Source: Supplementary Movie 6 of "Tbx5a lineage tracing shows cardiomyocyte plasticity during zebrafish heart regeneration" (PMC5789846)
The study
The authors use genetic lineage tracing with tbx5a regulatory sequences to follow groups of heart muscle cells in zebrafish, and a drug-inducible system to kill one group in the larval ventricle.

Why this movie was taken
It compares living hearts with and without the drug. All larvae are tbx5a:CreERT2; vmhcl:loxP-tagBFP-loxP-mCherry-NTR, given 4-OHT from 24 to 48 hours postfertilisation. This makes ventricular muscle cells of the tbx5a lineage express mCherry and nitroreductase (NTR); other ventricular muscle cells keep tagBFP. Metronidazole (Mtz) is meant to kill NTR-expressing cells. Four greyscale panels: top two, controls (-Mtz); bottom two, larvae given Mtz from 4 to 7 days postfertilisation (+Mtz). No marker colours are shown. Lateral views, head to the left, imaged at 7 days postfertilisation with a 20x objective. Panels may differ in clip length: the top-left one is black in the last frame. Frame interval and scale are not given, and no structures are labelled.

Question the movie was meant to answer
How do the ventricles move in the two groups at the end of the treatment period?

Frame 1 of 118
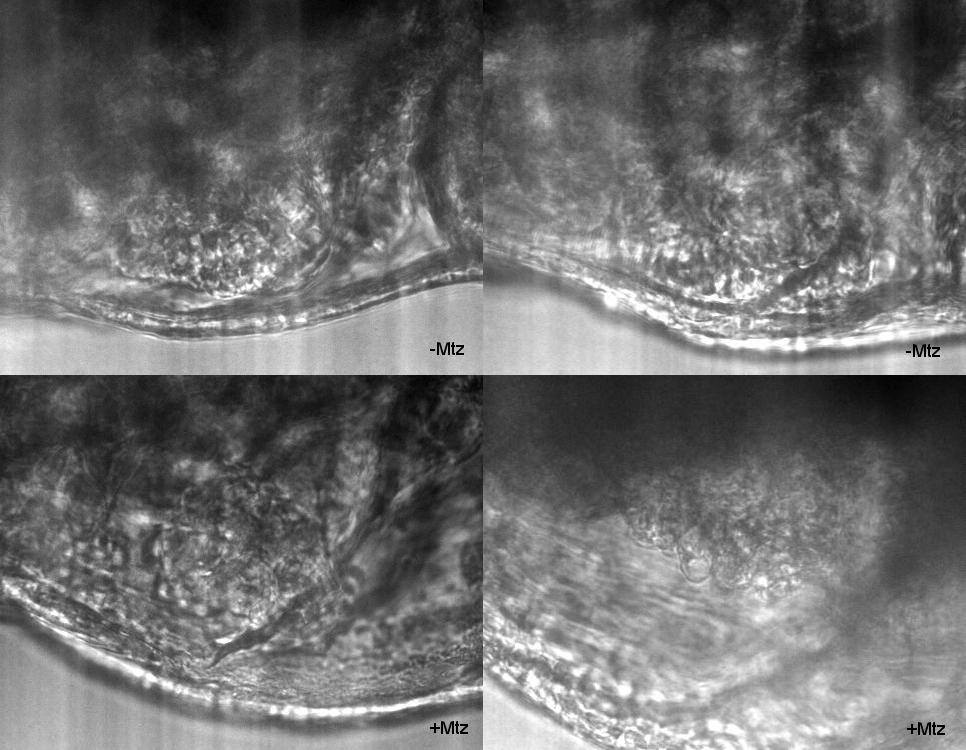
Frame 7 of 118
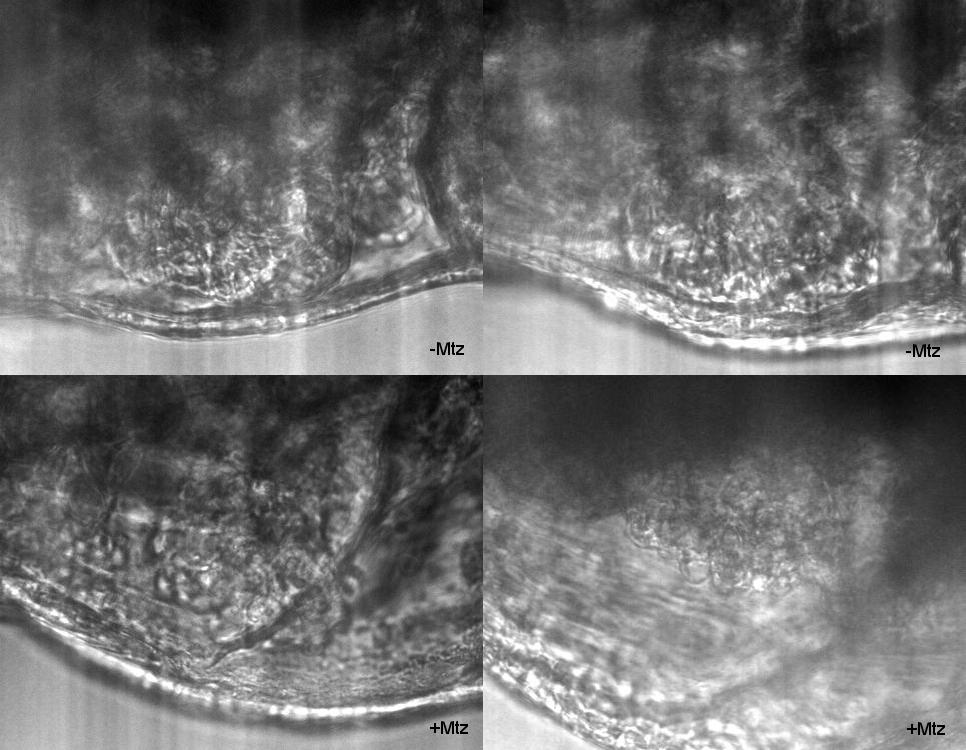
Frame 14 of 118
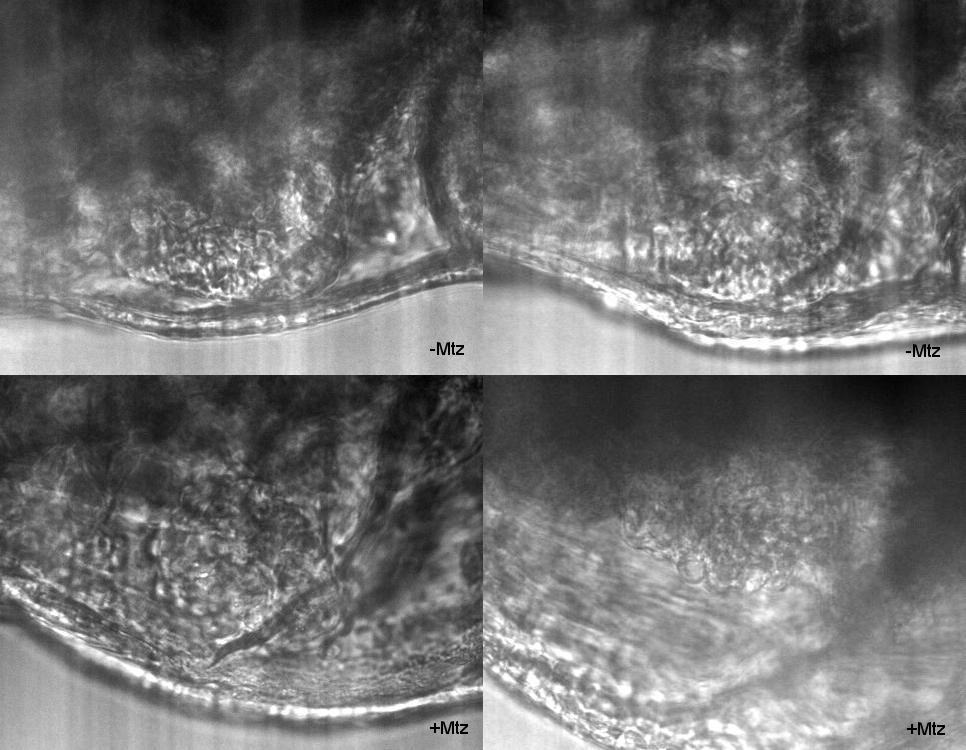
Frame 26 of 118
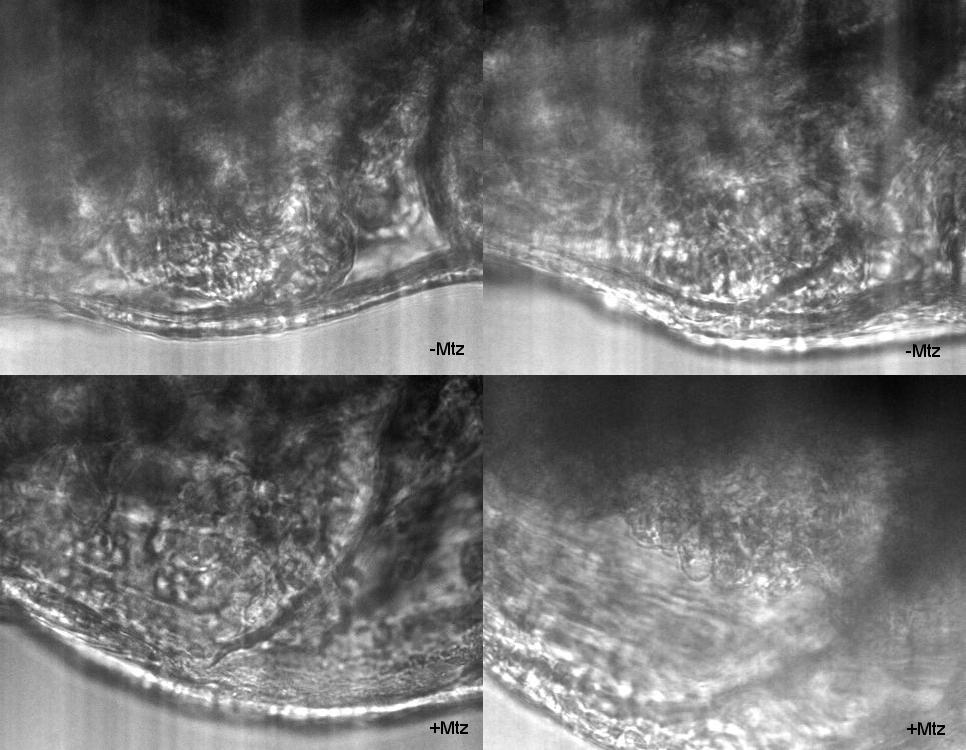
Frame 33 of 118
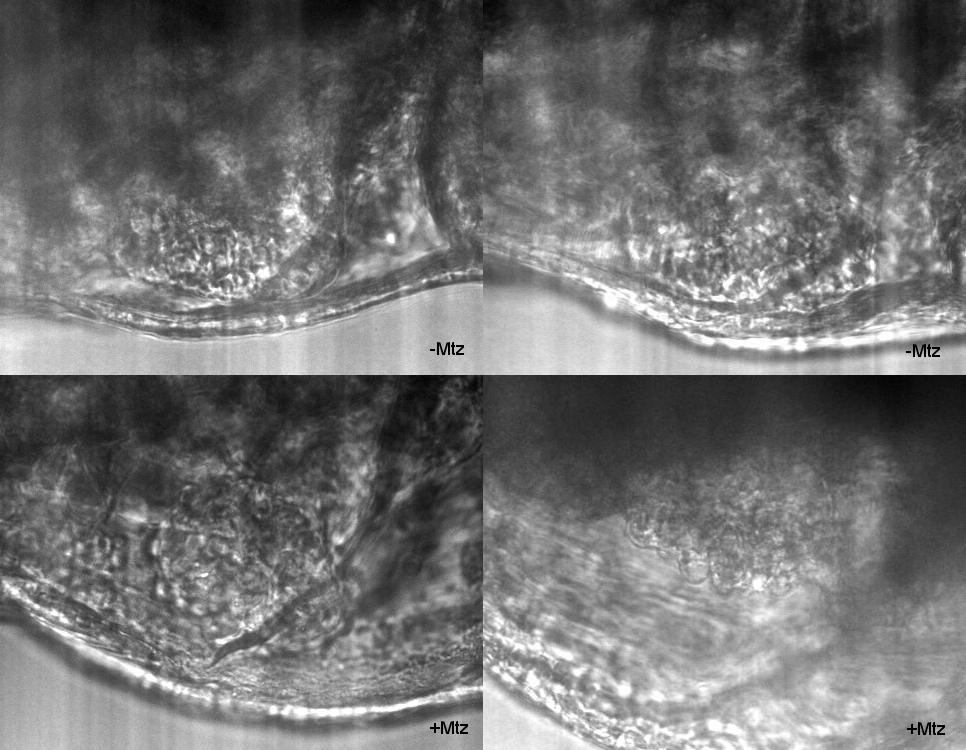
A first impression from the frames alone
Rhythm survives Mtz treatment while tissue shortening is small. Seen: both treated hearts repeat the same movements on every cycle, about every 19 and 26 frames, with no visible dropped or alternating beat. Their texture is compressed far less than the control trabeculae, which pack from streaks into beads. Established: the pacemaker lies upstream of the ventricle, so killing ventricular muscle need not stop the rhythm. Inference: the loss is in force, or in the number of contracting cells, rather than in pacing or one-to-one activation. Focal plane, tilt and two larvae per group limit this.

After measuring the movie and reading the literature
Treated hearts beat regularly but squeeze weakly
In 2 of 2 filmed young zebrafish given the drug meant to kill part of the heart muscle, the heart kept a regular beat over about five cycles while its main chamber squeezed less than in 2 of 2 untreated fish, a weakness the authors had already measured and reported.

The tests that would settle the cause cannot be run here. No drug-treated fish without nitroreductase was filmed, and the movie has no calcium signal, marker colours, chamber labels or frame interval.

What is seen is simple. In 2 of 2 treated larvae, as in 2 of 2 controls, the heart repeats itself at one period: 18.8 and 26.0 frames treated, 18.6 and 25.4 control. Intervals vary by less than half a frame. A synthetic dropped beat raises the half-frequency signal of the treated hearts six- to eightfold, and the real clips show nothing like it. This covers only 4.5-6.2 treated beats. Regularity is shown; equal heart rate and coupling to the atrium are not.

Shortening was measured by following tissue texture through a beat. Ventricular area shrinks by 10% and 12% in controls and by 3% and 5% in treated hearts; in the better-tracked anterior half, 16% and 13% against 4% and 7%. A known shrinkage is recovered almost exactly. The order survives four tracking filters and equal blurring, though the narrowest gap is small, 0.929 against 0.947. It is not uniform: among random small boxes a control shrinks more than a treated heart in 92% of pairs, and in only 84% for the closest two hearts. Tilt out of the plane remains untested.

The likeliest cause is loss and damage of the targeted ventricular muscle, with pacing spared because it lies upstream. The authors show mCherry loss and dying mCherry cells in other larvae; rounded cells line one treated ventricle here. Whether each cell pulls less, fewer pull, or activation spreads unevenly is unknown.

The main rival is the drug. It was used at 10 mM for three days. In the paper's survival plot, treated siblings carrying a single transgene fared no better than ablated fish, and another group found this dose directly toxic to larvae. Against it, the same schedule left 12 of 17 tbx5a-driver larvae looking normal while 17 of 19 with a pan-muscle driver swelled.

The weak squeeze is already in the source paper: text, Supplementary Fig. 12e and the review file. A similar ablation reduced ventricular area change elsewhere. Laser injury also slowed the beat, but timing and injury differ too much for a real contrast. What is left is a regularity measurement in two larvae, expected from anatomy and of low interest.

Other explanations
1) General Mtz toxicity, independent of NTR: about 20% as main cause, more as a contributor. For: 10 mM from 96 to 168 hpf; Supp. Fig. 12f, Mtz-treated single-transgenic siblings survive at about 20% versus 79% untreated (), not different from double transgenics; another group reports 10 mM as larval LD50 and directly toxic to larval tissue. Against: TUNEL in mCherry+ ventricular cells; Fig. rev 1, same Mtz schedule, 12/17 tbx5a-driver larvae normal versus 17/19 pan-muscle-driver larvae with oedema. Decisive test, +Mtz siblings filmed, cannot be run.
2) Focal plane, tilt or box placement: about 10% as sole cause. For: panels differ; sub-boxes overlap, TR versus BR ordered in only 84% of pairs. Against: order survives four closure thresholds and equal blurring, and the authors' outlines of more hearts agree. Out-of-plane tilt itself cannot be tested.
3) Skipped or alternating ventricular beats: under 3% for the filmed beats of 2 of 2 treated larvae. Intraventricular conduction delay is not excluded.
4) Unequal frame rates hide a change in heart rate: cannot be tested; only regularity within a clip is claimed.

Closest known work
Nearest: PMC5789846 (source, opened), same animals and movie, reports the reduced ventricular area change; rhythm not found. Nearest outside: PMC6592682 (passages opened), vmhc:mCherry-NTR plus Mtz lowers ventricular fractional area change at 24 h, recovered at 96 h; differs by targeting the ventricle through vmhc rather than the tbx5a lineage; its heart rate was not found in the passages returned. PMC3819623 (passages opened): laser injury lowers ejection fraction and also heart rate (117 vs 167 bpm in the abstract, 157 in the body) at 2 h; differs in injury, age and slowed rate. PMC9616726 (passages opened): laser-injured larvae, ejection fraction 54% versus 74% at 2 h, recovering. PMC10817848 (passages opened): Mtz on NTR-negative larvae left nitric oxide unchanged; not a contraction test. PMC10417516 (passages opened): 10 mM Mtz toxicity. PMC8010688 (opened, no matching passage). PMC8070559 and PMC6831700 seen only as search results.
Left as new: only the beat-regularity measurement in 2 larvae.

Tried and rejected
Whole-panel flow speed: mixes chambers and focus. Local area maps: noisy where closure error is high. A claim that the groups separate cleanly was dropped: whole-ROI ranges do not overlap, but random sub-boxes do. The claim that tracking failure makes the gap conservative was also weakened: loosening the filter lowers TL from 0.929 to 0.871, as expected, but TR changes from 0.859 to 0.874 on the last step. Twice-rate patches in control posterior boxes (18-27%) are probably harmonics of motion, which is inference. Equal heart rate dropped: frame interval unknown. The source paper was opened in the same block as the first measurement, so the work was not blind.

